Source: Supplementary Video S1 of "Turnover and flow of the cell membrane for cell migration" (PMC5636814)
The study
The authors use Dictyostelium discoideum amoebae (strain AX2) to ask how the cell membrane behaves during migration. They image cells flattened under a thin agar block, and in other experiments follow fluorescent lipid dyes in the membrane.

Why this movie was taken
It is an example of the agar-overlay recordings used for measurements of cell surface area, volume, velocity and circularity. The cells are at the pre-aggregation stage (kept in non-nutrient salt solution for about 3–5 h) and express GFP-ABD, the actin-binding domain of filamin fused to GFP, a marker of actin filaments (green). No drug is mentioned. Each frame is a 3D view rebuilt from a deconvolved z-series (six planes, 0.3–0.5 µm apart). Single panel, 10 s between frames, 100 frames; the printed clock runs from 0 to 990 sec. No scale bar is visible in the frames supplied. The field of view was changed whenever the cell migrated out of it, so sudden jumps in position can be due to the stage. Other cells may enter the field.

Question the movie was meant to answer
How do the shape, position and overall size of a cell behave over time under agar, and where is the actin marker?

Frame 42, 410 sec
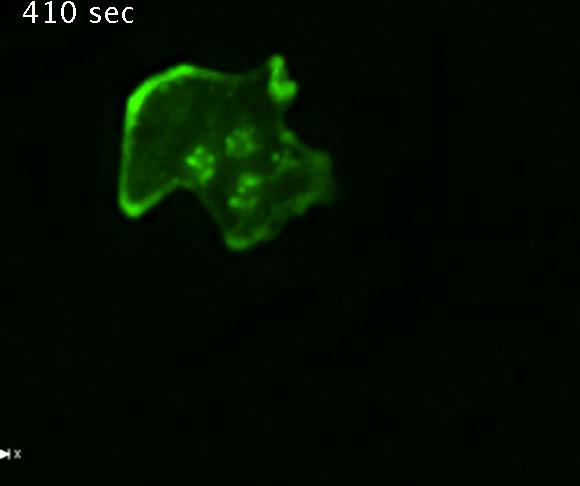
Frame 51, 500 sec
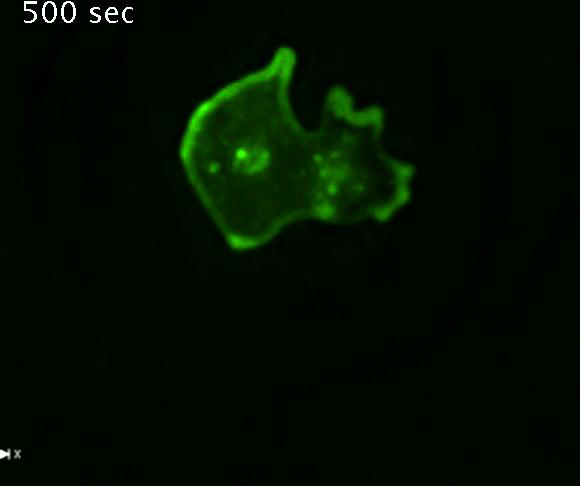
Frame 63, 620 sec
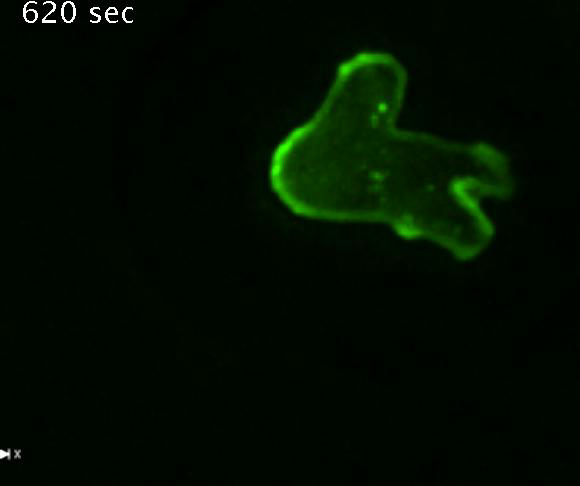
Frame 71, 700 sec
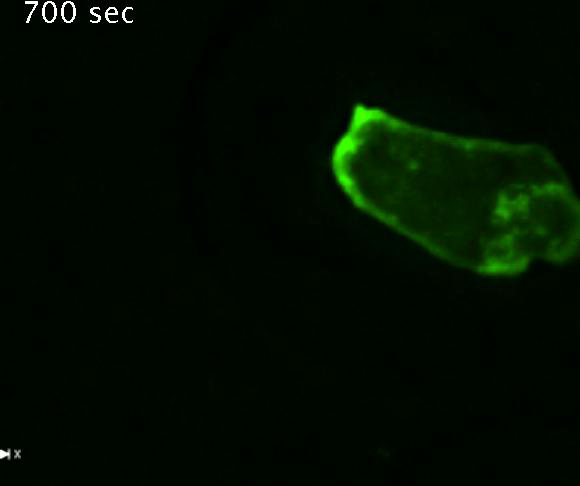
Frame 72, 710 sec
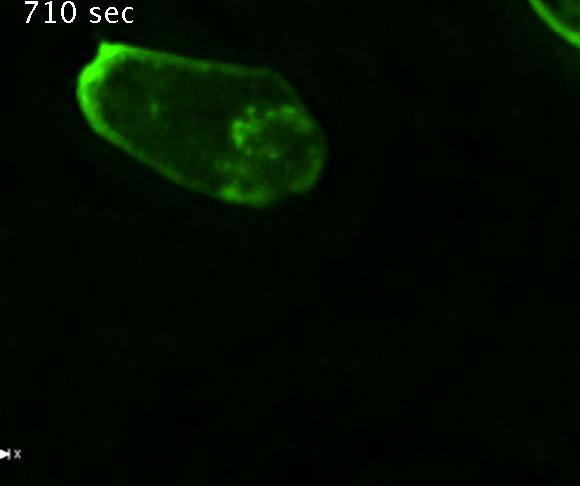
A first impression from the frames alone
Internal actin patches share a life history: mottled patch, ring or rosette, a few bright foci, one spot, gone. Seen: rosettes at 410-420 sec open, and one becomes a ring with a bright focus at 480-500, a single focus by 530, then disappears. At 790-840 a ringed patch becomes a tight group of foci at 870 and one spot at 900, gone by 930. The clump at 90-140 sec ends similarly, with three foci and then one. The patches nearly hold their place while the rear approaches, although the early focus drifted. Known from other work: ordinary ventral actin dots last tens of seconds, whereas actin waves and macropinocytic cups form larger rings. Inference: the repeated condensation to bright foci suggests an ordered process, such as an actin wave contracting, a cup failing or closing against a surface, or a podosome-like rosette. The dorsal side touches agar, so attachment to the agar is as possible as ventral attachment.

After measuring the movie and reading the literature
Some actin patches shrink to single dots
In one flattened, crawling amoeba, 6 of 9 hand-picked actin patches shrank to a last bright dot or compact clump that then disappeared, but only 3 were first seen as a clear ring and the cause is unknown.

As this flattened amoeba crawls, patches of filamentous actin appear inside it. I hand-picked nine. Six end in one focus or compact clump, three do not, and only three first show a clear ring. There is one cell and one movie, with no z planes and no marker besides actin, so the mechanism cannot be tested.

The best case is patch C. It is a hollow ring about 4 µm across at 810 s, fills, becomes three foci, leaves one from 880 to 910 s and is gone at 920 s. From 820 to 860 s area fell 59% while signal above cytosol fell 16%, so actin was gathered as the patch shrank. Two foci then vanished where they stood, leaving the third fixed. The last spot is a survivor, not a merger.

Patch B also goes from ring (440-460 s) to three lobes, one focus and nothing, but unevenly: its signal nearly trebles, halves and recovers, and its area shows no significant trend. A withdrawing arm tip gives a third ring case, by eye. A, B0 and D show later steps. In B0 and D signal falls in step with area, so condensation is clear only in C. E splits, F scatters and G never condenses. B and C move less than half as far as the cell, while A's last focus roams.

The best reading of the ring cases is a planar, wave-like or cup-like actin domain that collapses and breaks into foci. Actin-bounded territories that shrink are known in this species (PMC3199247, the nearest paper opened), as are short-lived actin dots. A closing cup remains a strong rival: published cups brighten before closing and this paper finds rapid membrane uptake. My vacuole test does not decide. A dim point does lie close to C's end site at 930-940 s, though an existing vacuole passing there could cause it. Independent actin dots going out in turn would explain the scattering patches.

Fig 2E prints stills of these patches without comment; the source text and supplement passages read do not describe them. What may be new is only the order ring, foci, last focus, in 3 of 9 patches of one cell, and the unread eupodia papers may already contain it. Separate z planes with a PIP3 reporter and a fluid dye would decide.

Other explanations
1. Productive macropinocytic or phagocytic cup closing at lip or base, about 28%.
For: shrinking ring; published cups brighten in F-actin about 20 s before closure; the source paper finds fast membrane internalisation.
Against: reduced pinocytosis at this stage as the authors state; smooth cell surface by SEM.
The vacuole test is inconclusive: the local minimum does fall close to C's end site at 930-940 s (25 and 23, median 31-32), and B's window reaches 23-24 at 570-580 s, against 19 in a visible vacuole. Rear movement of an existing dark vacuole, or the approaching edge, could explain these, but a new vesicle is not excluded.

2. Cluster of independent eupodia or actin dots going out at different times, about 20%.
For: two C foci vanish in place; E, F and G scatter; B0 and D lose signal in step with area.
Against: hollow rings in 3 of 9 and C's near-conserved signal.

3. Actin-coated endosomes or clathrin-linked clusters, about 8%, best for A's roaming focus. Against for C: last focus fixed.

4. Rendering, saturation, stage or bleaching artefact, about 4%. They distort intensity, so the signal comparison is weak, but not ring-to-dot geometry.

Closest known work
Nearest opened paper: PMC3199247. Actin waves bound territories on the substrate side that shrink to a minimum and re-expand, with clathrin-linked clusters outside. Same: shrinking actin-bounded areas. Differs: cells recovering from actin depolymerisation, re-expansion, no ring-to-last-focus order in migrating agar-flattened cells.

PMC2851664 (opened): waves as planar cup mimics, reciprocal expansion and shrinkage, small clathrin-linked patches.

PMC7614961 (opened) and review PMC7616836 (opened): macropinocytic cups close at lip or base. Same: ring closing. Differs: macropinocytosing cells in 3D, vesicle formed.

PMC5154761 (opened): large cups fragment into smaller ones; basal waves; vegetative Ax2.

PMC9197732 (opened): reviews actin dots and eupodia, 15-20 s lifetime. Same: bright actin dots. Differs: passages read give no ring-to-dot order. The primary eupodia papers it cites (Fukui 1997, 1999; Uchida and Yumura 2004) were not opened and could already describe this.

PMC4370635, PMC5765046 (not opened, search results only): podosome rosettes in mammalian cells.

Left as possibly new: only the ring-to-foci-to-one-focus order in this setting, in 3 patches of one cell.

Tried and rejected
A shared life history for all patches: rejected (E, F, G). Condensation as a general rule: rejected, clear in C only; B0, D and F lose signal about as fast as area or faster. Merging as the last step: rejected for C, open for B. Moving with the cell: rejected for B and C, not for A. Stage jumps or bleaching as cause: rejected. New vacuole at the end site: inconclusive, not rejected. Threshold statistics for C after 920 s, A from 140 s and the Tip are contaminated by cell edge or other spots and were not used. No time-reversed or blind selection control was run. Searches for eupodia under agar and planar ring closure gave no direct match.

